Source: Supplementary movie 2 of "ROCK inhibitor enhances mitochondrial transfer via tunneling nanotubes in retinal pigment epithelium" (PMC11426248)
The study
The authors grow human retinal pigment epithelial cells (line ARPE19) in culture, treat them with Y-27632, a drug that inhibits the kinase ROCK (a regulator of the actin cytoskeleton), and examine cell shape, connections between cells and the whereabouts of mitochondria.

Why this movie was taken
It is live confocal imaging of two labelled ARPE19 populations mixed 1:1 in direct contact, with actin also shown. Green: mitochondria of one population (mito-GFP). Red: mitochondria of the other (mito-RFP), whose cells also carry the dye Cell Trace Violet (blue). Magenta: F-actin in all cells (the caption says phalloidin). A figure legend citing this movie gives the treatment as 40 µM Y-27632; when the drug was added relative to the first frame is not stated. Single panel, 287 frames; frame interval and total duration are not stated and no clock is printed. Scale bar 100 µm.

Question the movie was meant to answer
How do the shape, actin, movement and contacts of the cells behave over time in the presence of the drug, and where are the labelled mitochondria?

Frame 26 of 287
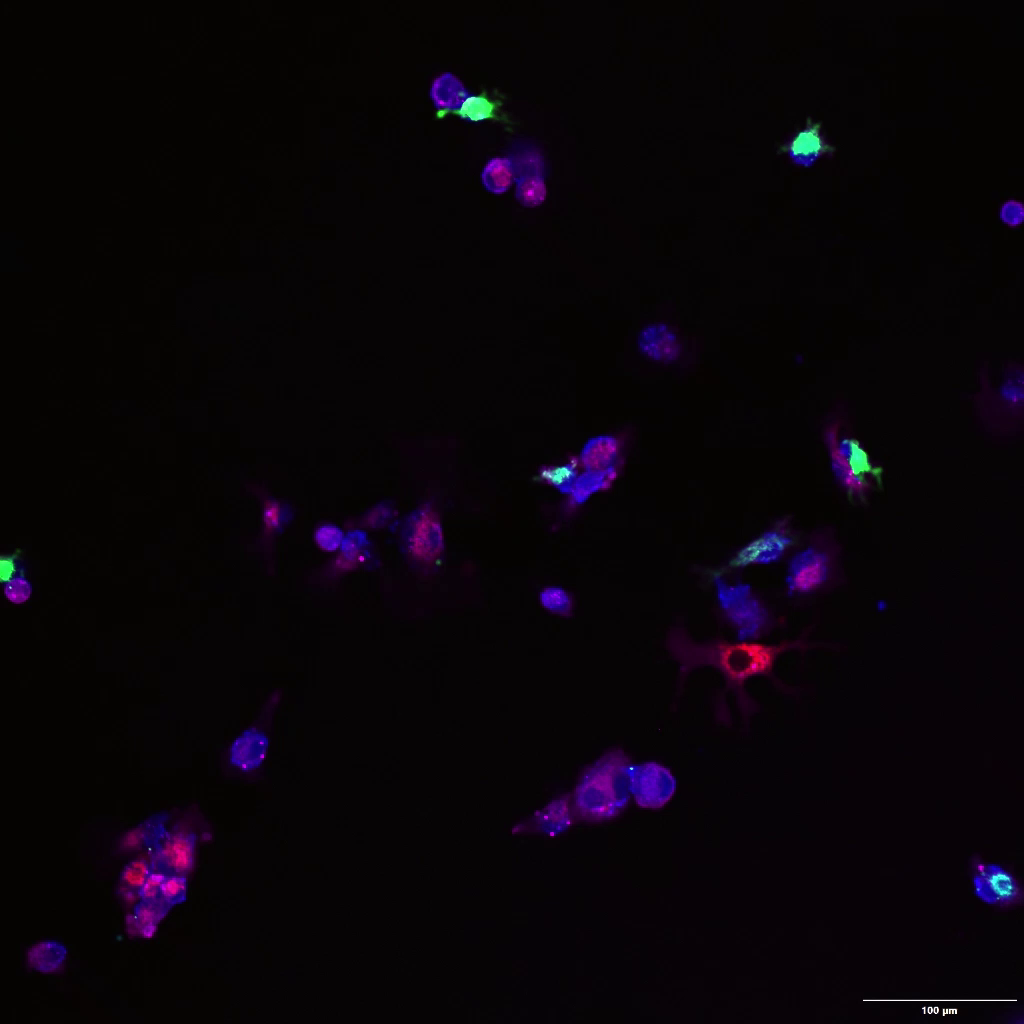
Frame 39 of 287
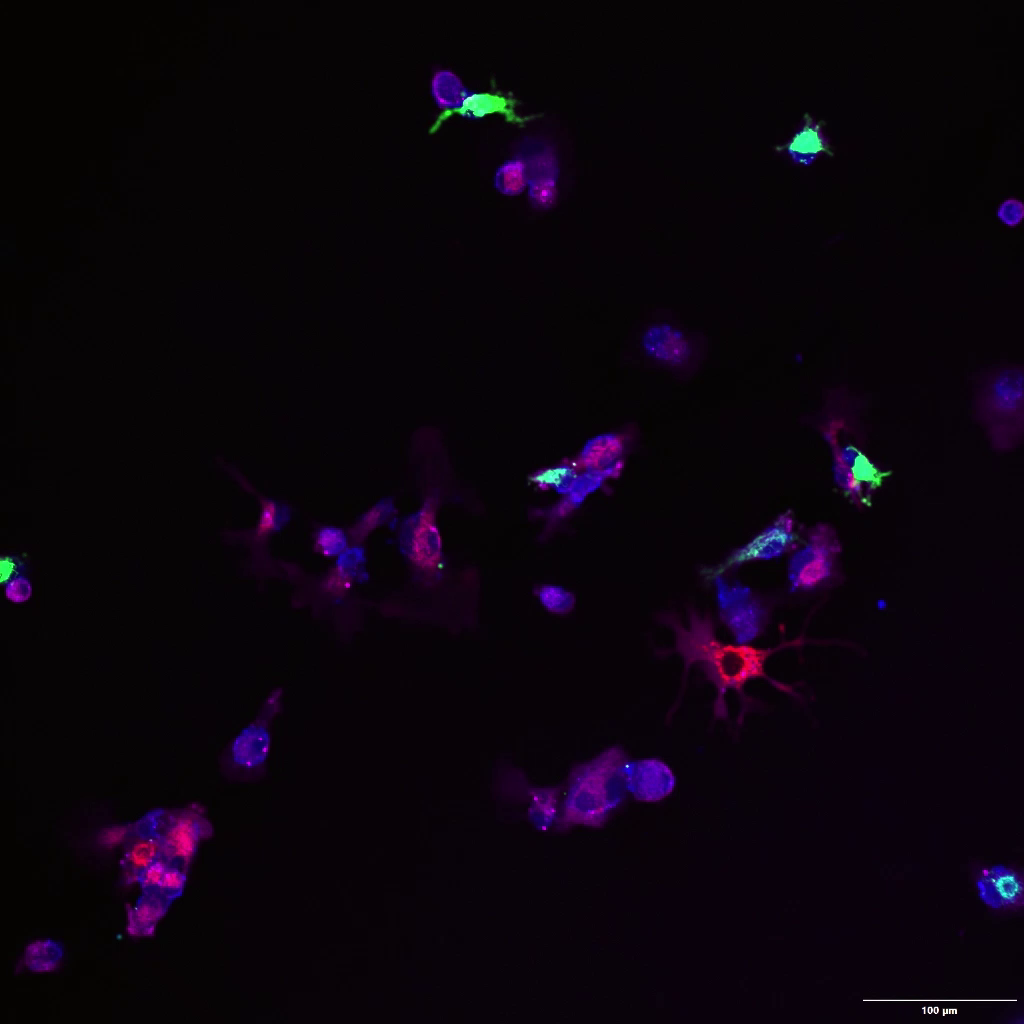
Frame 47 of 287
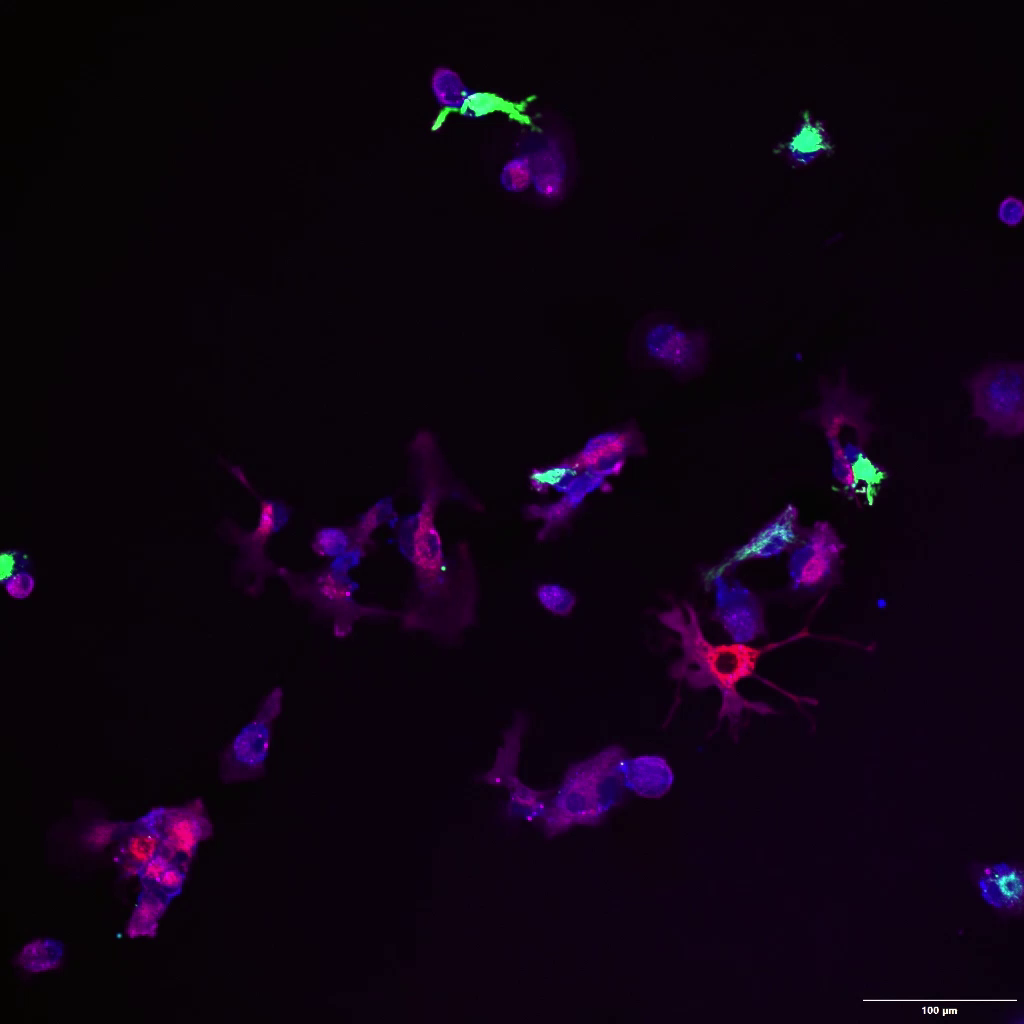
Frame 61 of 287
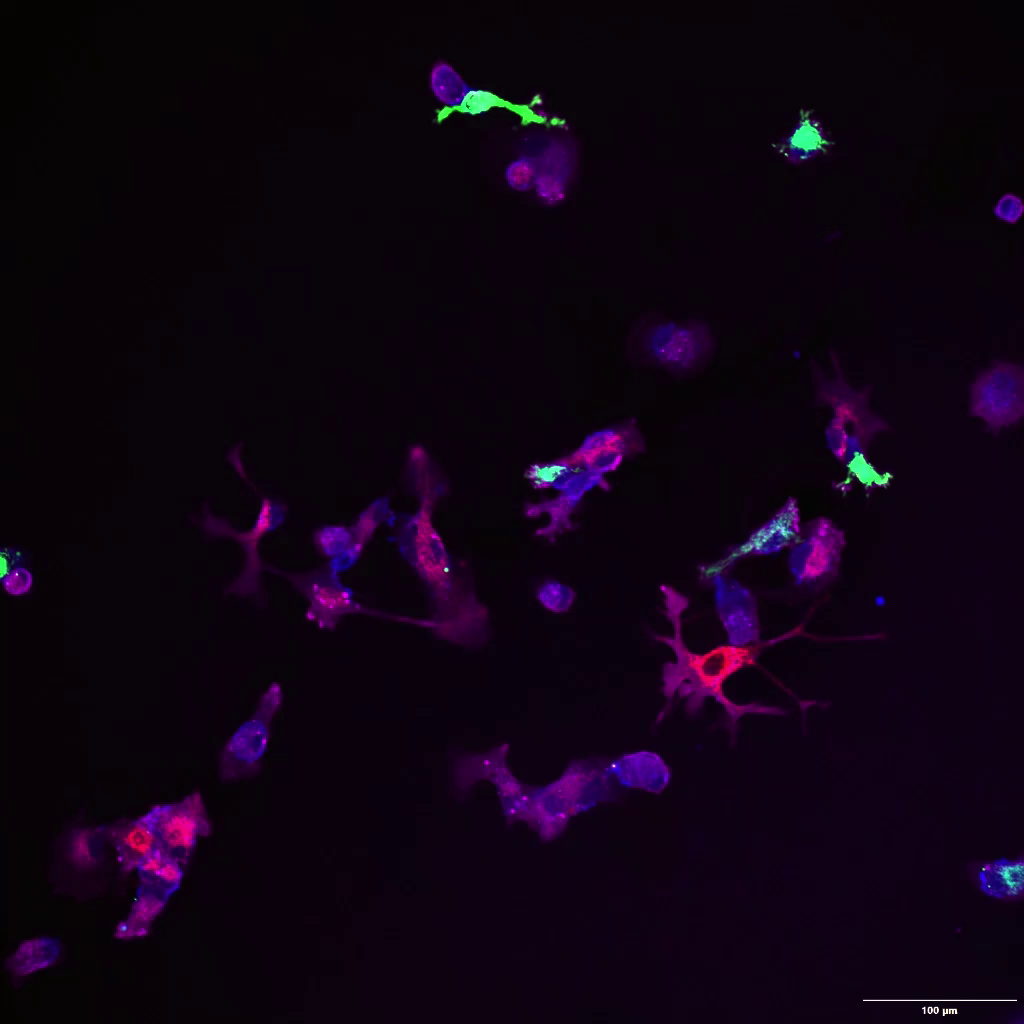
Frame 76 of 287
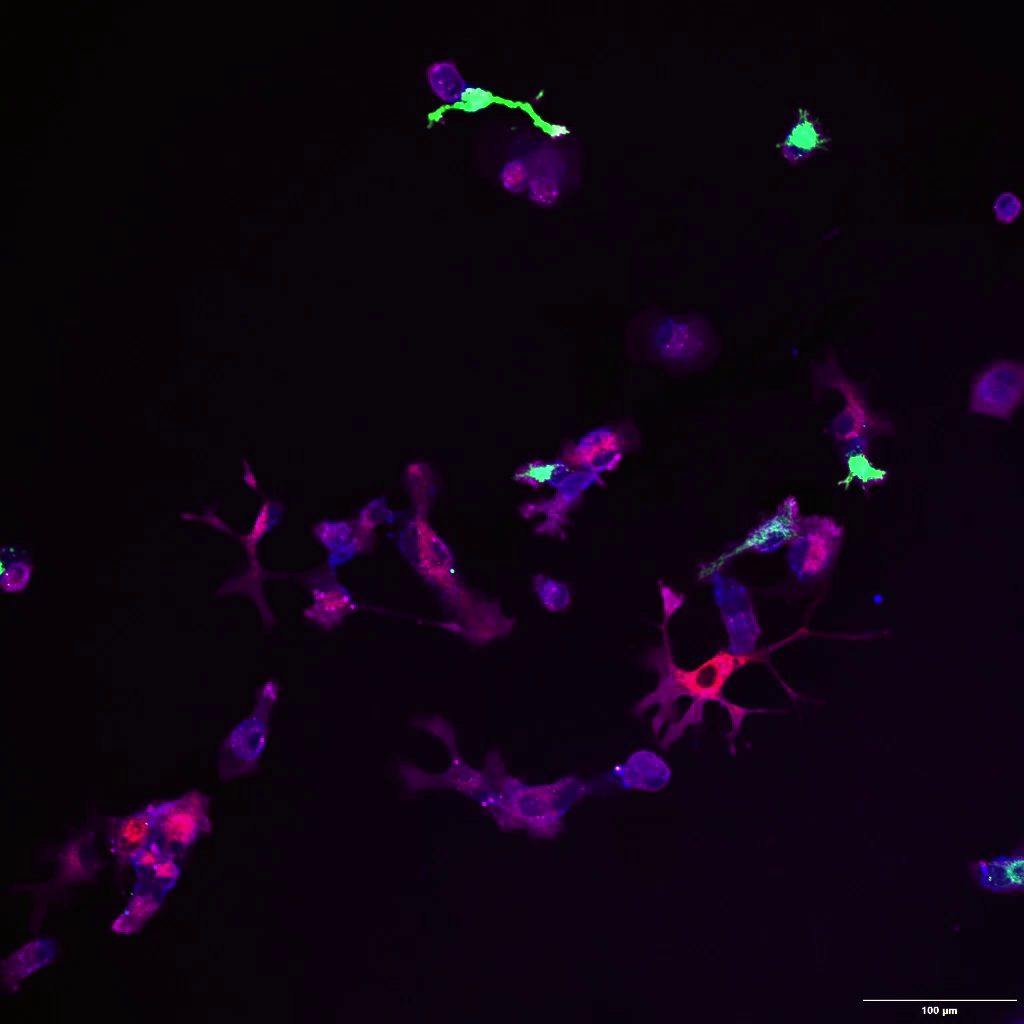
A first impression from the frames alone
Mito-GFP fills whole cell outlines, spikes and process tips in some cells, so it may not mark only mitochondria there. Seen: in the brightest mito-GFP cells the signal fills the body, thin spikes and process tips as a solid silhouette. The filamentous mito-GFP cell shows a network, and mito-RFP in the strong cell is perinuclear and fades along the arms. Known: high expression or weakened import can leave a mitochondria-targeted protein in the cytosol. Inference: apparent entry of mitochondria into long mito-GFP processes, and shed mito-GFP fragments, may be partly cytosolic GFP. Display saturation or dense mitochondria could look the same. This bears directly on any transfer claim.

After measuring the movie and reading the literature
Solid green cells: clipped display, label location untested
The brightest cells look evenly filled with the mitochondrial label largely because the green display is clipped at its maximum, so the movie cannot show whether some label sits outside mitochondria, although late in the movie all four bright cells measured have actin-rich edges without visible green.

The two tests that would decide this, unsaturated green images and a second mitochondrial marker, cannot be run here. A third, the beading of thin processes, was run and does not discriminate.

Mitochondria-targeted GFP should draw mitochondria, not whole cells. Several of the brightest cells in this movie instead look like solid green cut-outs with filled spikes, while one dimmer cell shows a network. Has the label escaped into the cytosol?

The silhouettes are real but clipped. In 3 of 3 bright cells, 40-63% of pixels are at maximum, against 0-12% in the filamentous cell. When that cell was brightened four- to six-fold and clipped, it became a largely solid shape with spikes. Solidity therefore says little about where the GFP is.

Two observations favour mitochondria under the clipping. At frame 287, all four bright cells measured had mostly green-free actin edges: 12 of 14, 12 of 14, 17 of 17 and 20 of 24 actin-positive sectors. Brightfield in Movie 1, the same field, shows bleb outlines without green in two of them. And Movie 3 shows bright mito-GFP cells with dense cores and separate radial filaments, a form that would resemble a spiked silhouette if over-brightened. Early outlines are not tested by the edge measure.

Several measurements go the other way. The bipolar cell fills its outline at frames 61-150 and shows no nuclear gap. Strong actin overlaps 44% of its solid green, and 62% in the fourth cell, against 17% in the filamentous control. Green along unclipped processes is uneven, but a cell-filling blue signal in a neighbour's arms varied to an overlapping extent, so this cannot count as proof of mitochondria. Faint diffuse label may also lie below the display black level.

Solid cells were essentially absent from Movies 3 and 4, though display settings differ; one similar cell appears in Fig. S3C. The paper does not discuss them, and I found no independent mitochondrial marker in its text. Its live transfer example shows discrete rods, so that example does not depend on these cells. Label leakage is an already recognised design concern.

I conclude that clipping explains the solid look well (about 70%), and that material cytosolic GFP in at least one cell remains possible (about 25%). Where the label sits in these cells cannot be told from this movie.

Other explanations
(a) Material cytosolic GFP in at least one bright cell, most likely the bipolar one: about 25%. FOR: fill to tips at frames 61-150, no visible nuclear void, green over the actin cap; beading not clearly different from a diffuse signal. AGAINST: 12 of 14 actin-positive edge sectors green-free at frame 287, near-zero gaps in processes. Display black level may hide faint GFP.
(b) Damage or swelling releasing matrix GFP: about 3%. Cells round up late, but no viability marker; compact green with green-free blebs argues for retention.
(c) Focus change: about 2%, contributory only. Saturation is already 43-58% at frame 1, before the filamentous cell softens.

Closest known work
Nearest opened: PMC9674635 (passages). It compares lentiviral COX8A-targeted proteins for transfer studies, with a tandem COX8A signal 'to prevent the leakage of fluorescent protein into the cytosol', a weak promoter and MitoTracker co-staining. Same: COX8 label, lentivirus, leakage concern. Differs: other cells, and no notable leakage found; not about clipping. 
PMC10917768 (passages opened): dye transfer is not mitochondrial transfer; COX8a-GFP passed far less. Differs: dyes are the problem. 
PMC6953047 and PMC11653698: abstracts only: dual or incomplete targeting.
Left as new: nothing general; only a caution about reading these few clipped cells.

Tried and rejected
Process beading as evidence for mitochondria: withdrawn as a deciding test, because a cell-filling blue signal gave overlapping values (0.08-0.31 against 0.14-0.39); clipping also alters it. Nuclear void: inconclusive. Red and blue layers as unclipped GFP copies: rejected, block artefacts. The actin-pixel measure at frames 140-230 sometimes picked up green spikes (G 61-143). Fragment counts near the pronged cell include pieces of the filamentous cell, so shedding was not counted. Mito-RFP comparison: not brightness-matched.

